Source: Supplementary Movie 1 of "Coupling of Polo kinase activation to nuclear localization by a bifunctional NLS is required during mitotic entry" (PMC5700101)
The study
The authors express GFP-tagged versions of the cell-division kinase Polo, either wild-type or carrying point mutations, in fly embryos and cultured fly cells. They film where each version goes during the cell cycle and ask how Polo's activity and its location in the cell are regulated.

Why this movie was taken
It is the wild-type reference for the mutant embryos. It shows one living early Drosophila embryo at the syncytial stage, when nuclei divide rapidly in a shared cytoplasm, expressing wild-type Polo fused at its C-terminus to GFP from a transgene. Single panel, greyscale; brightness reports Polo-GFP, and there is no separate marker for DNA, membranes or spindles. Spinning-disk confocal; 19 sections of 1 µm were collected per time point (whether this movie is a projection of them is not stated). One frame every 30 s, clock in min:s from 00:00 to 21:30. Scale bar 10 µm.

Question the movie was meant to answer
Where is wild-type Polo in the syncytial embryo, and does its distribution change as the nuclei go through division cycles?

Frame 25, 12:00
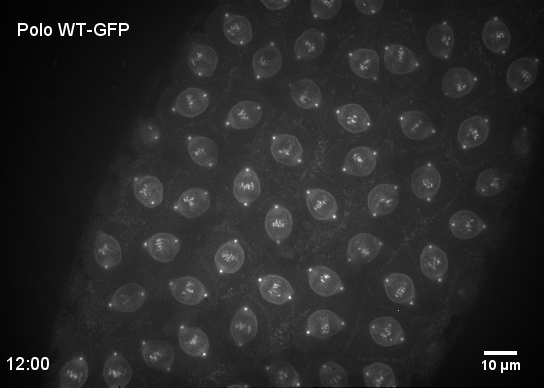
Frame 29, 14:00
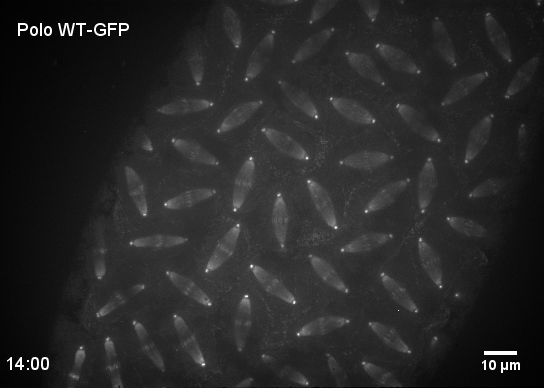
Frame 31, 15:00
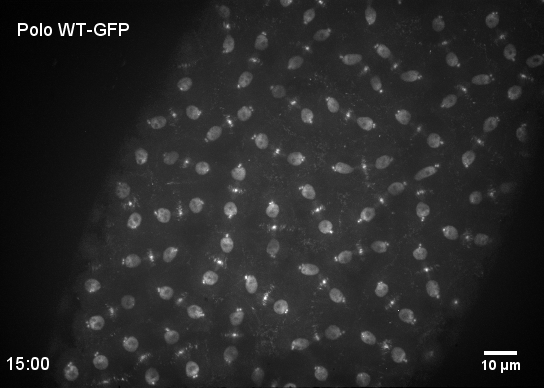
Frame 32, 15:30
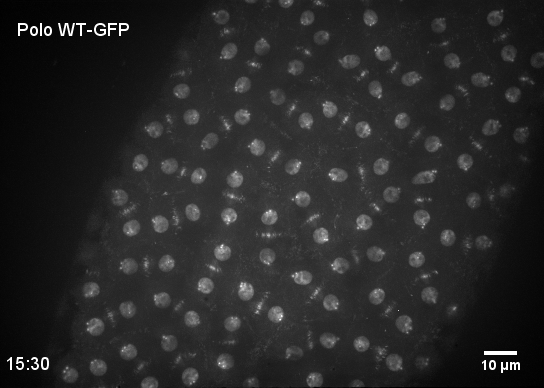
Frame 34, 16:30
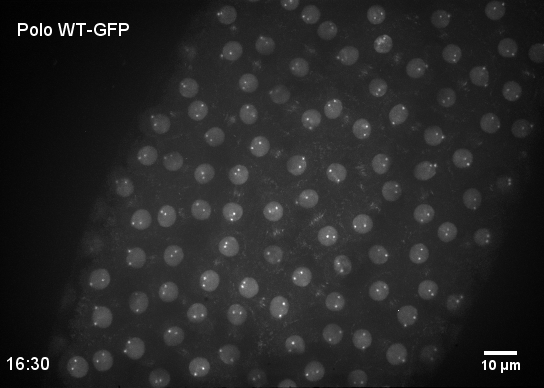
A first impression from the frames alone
One spindle seems to align its chromosomes early but exit mitosis late, and one of its daughters then stays dim in Polo. At 11:30 this nucleus already has a straight row of Polo-bearing kinetochores while most neighbours are scattered. At 13:30 it still has a cluster of spots at its equator when most plates have dispersed. At 14:30 it is still a rod with one midzone band while neighbours are dumbbells joined by stalks. From 15:00 its lower daughter is clearly dimmer than its sister, is oval at 17:00, and stays dim and soft-edged later. Early alignment followed by late exit does not fit a simple clock offset. It would fit a locally delayed anaphase, for example from a late attachment or a damaged chromosome. In other work on fly embryos, nuclei that fail mitosis drop from the cortex, so the dim daughter could be starting to sink. Less Polo import or a tilted spindle would also fit. Fallout itself is not seen, and its centrosomes remain visible at the end.

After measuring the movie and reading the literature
Dim daughter nucleus probably reflects a tilted spindle
In one fly embryo glowing with Polo kinase, a single spindle divided slightly later than most neighbours and gave one dim daughter nucleus, but that side of the spindle was already dim before anaphase, which fits a spindle lying at different depths better than a damaged nucleus, although depth itself could not be measured.

The deciding tests, depth and total Polo per nucleus in the original stack, could not be run. What follows narrows the cause but does not prove it, and concerns one spindle in one embryo.

The first reader linked early alignment, late exit and one dim daughter. Each is visible; the link is not supported.

At 11:30 the chromosome row is third flattest of about 38, but average 30 s later, and early flatness does not predict lateness (rho 0.02). At 13:30 the plate is eighth latest of 39. That counts partly for the reader: 6 of its 8 nearest neighbours are earlier, 2 later. Waves with local variation are known in these embryos (PMC3813724).

The lower daughter is 2.6-fold dimmer than its sister, second most unequal of 33 pairs, though 6 of 33 exceed twofold. Its side was dim beforehand: from 11:30 the lower pole has about half the signal of the upper. Pole inequality predicts daughter inequality in 32 other spindles (rho 0.54) and again in the first mitosis (rho 0.83, n 18). Lateness does not (rho -0.05; 0.14 and 0.37, not significant). None of 8 other similarly late spindles has a twofold dim daughter; spindle 11 has the dim daughter with median timing.

I read this as a spindle half lying at a different depth, about 60% likely together with ordinary late timing. Against it: the link is not significant among central spindles (rho 0.33, p 0.16, n 20), only 3 of 5 other strongly unequal pairs clearly follow it and 1 is opposite, and the spindle is not foreshortened. A true Polo difference would give the same link, and the daughter remains dim in the published projection.

A chromosome fault is a serious rival. The paper reports more minor defects, including anaphase bridges, in embryos expressing PoloWT-GFP, so this wild-type reference is not free of mitotic errors. No bridge or lagging mass is seen here, but there is no DNA marker.

Fallout is not favoured: the nucleus returns from 0.68 to 0.88 of the local median and keeps two centrosomes to the end. Later loss is untested.

Fig. 1a appears to show this same spindle, its remaining plate and its dim daughter, without comment in the passages read. Supplementary Fig. 1c plots prophase ratios, not sisters. The two mutant embryos cannot test sister brightness. Little is left as new, so I score it low.

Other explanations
1. Local anaphase delay from a chromosome or attachment fault (about 15%). For: later than 6 of 8 nearest neighbours; the paper itself reports more minor defects, including anaphase bridges, in embryos expressing PoloWT-GFP, shown in Fig. 6f,g, so this is a real background risk. Against: 0 of 8 similarly late spindles give a 2-fold dim daughter; the pole is dim before anaphase; no bridge or lagging mass is seen, though there is no DNA marker.
2. Dim daughter beginning fallout (about 5%). For: oval, dim, sometimes soft. Against: its deficit shrinks (0.68 to 0.88 of local median) and two centrosomes remain beside it at frame 44, at 90 and 62 against a local median of 70. The movie ends before the next mitosis, so later loss is untested.
3. Genuinely less Polo at one pole and in one daughter (about 12%). For: still dim in the authors' deconvolved projection; the pole-daughter link fits this too. Against: it appears within 30 s in prometaphase; best-plane nucleus/cytoplasm ratios in Supplementary Fig. 1c are tightly clustered, roughly 1.5-1.8 read by eye, though those are prophase nuclei.
4. Fading, saturation or splicing: fading is slow and field-wide and sisters are compared within one frame.

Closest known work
Nearest: PMC5700101 (source, opened): same spindle displayed; anaphase bridges known in fixed embryos of this genotype. It does not compare sister nuclei or link pole to daughter brightness in the passages read.
PMC3813724 (opened, passages): metaphase and anaphase onsets sweep the embryo as waves, with variation inside slices. Differs: histone marker, averages, no single spindles.
PMC10153138 (opened, passages): Btsz RNAi causes spindle collisions and nuclear fallout. Differs: neither is seen here.
PMC3566930 (search abstract only): reduced MOF gives mitotic asynchrony and bridges.
What is left as new: only an unremarked pole-to-daughter brightness link in one embryo, probably optical. No paper on unequal Polo in sister nuclei turned up in five searches.

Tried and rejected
Automatic masks lost spindles; replaced by seeded pole tracking, which still fails on some late or edge poles (for example spindle 27's pole ratio jumps between frames 25 and 26). A waist score at frame 30 was noisy and is not used. Sister pairing: 17 pairs, 14 without the focal pair, no output, then 33 with a field-shift correction; the link was positive in every version that ran. In the first mitosis one extreme edge pair (22) dominates the uncentred value, so only the rank correlation is quoted. A planar wave explains 27% of timing variance. Progressive dimming was tested and not found. Not run: depth, total Polo per nucleus, DNA marker.

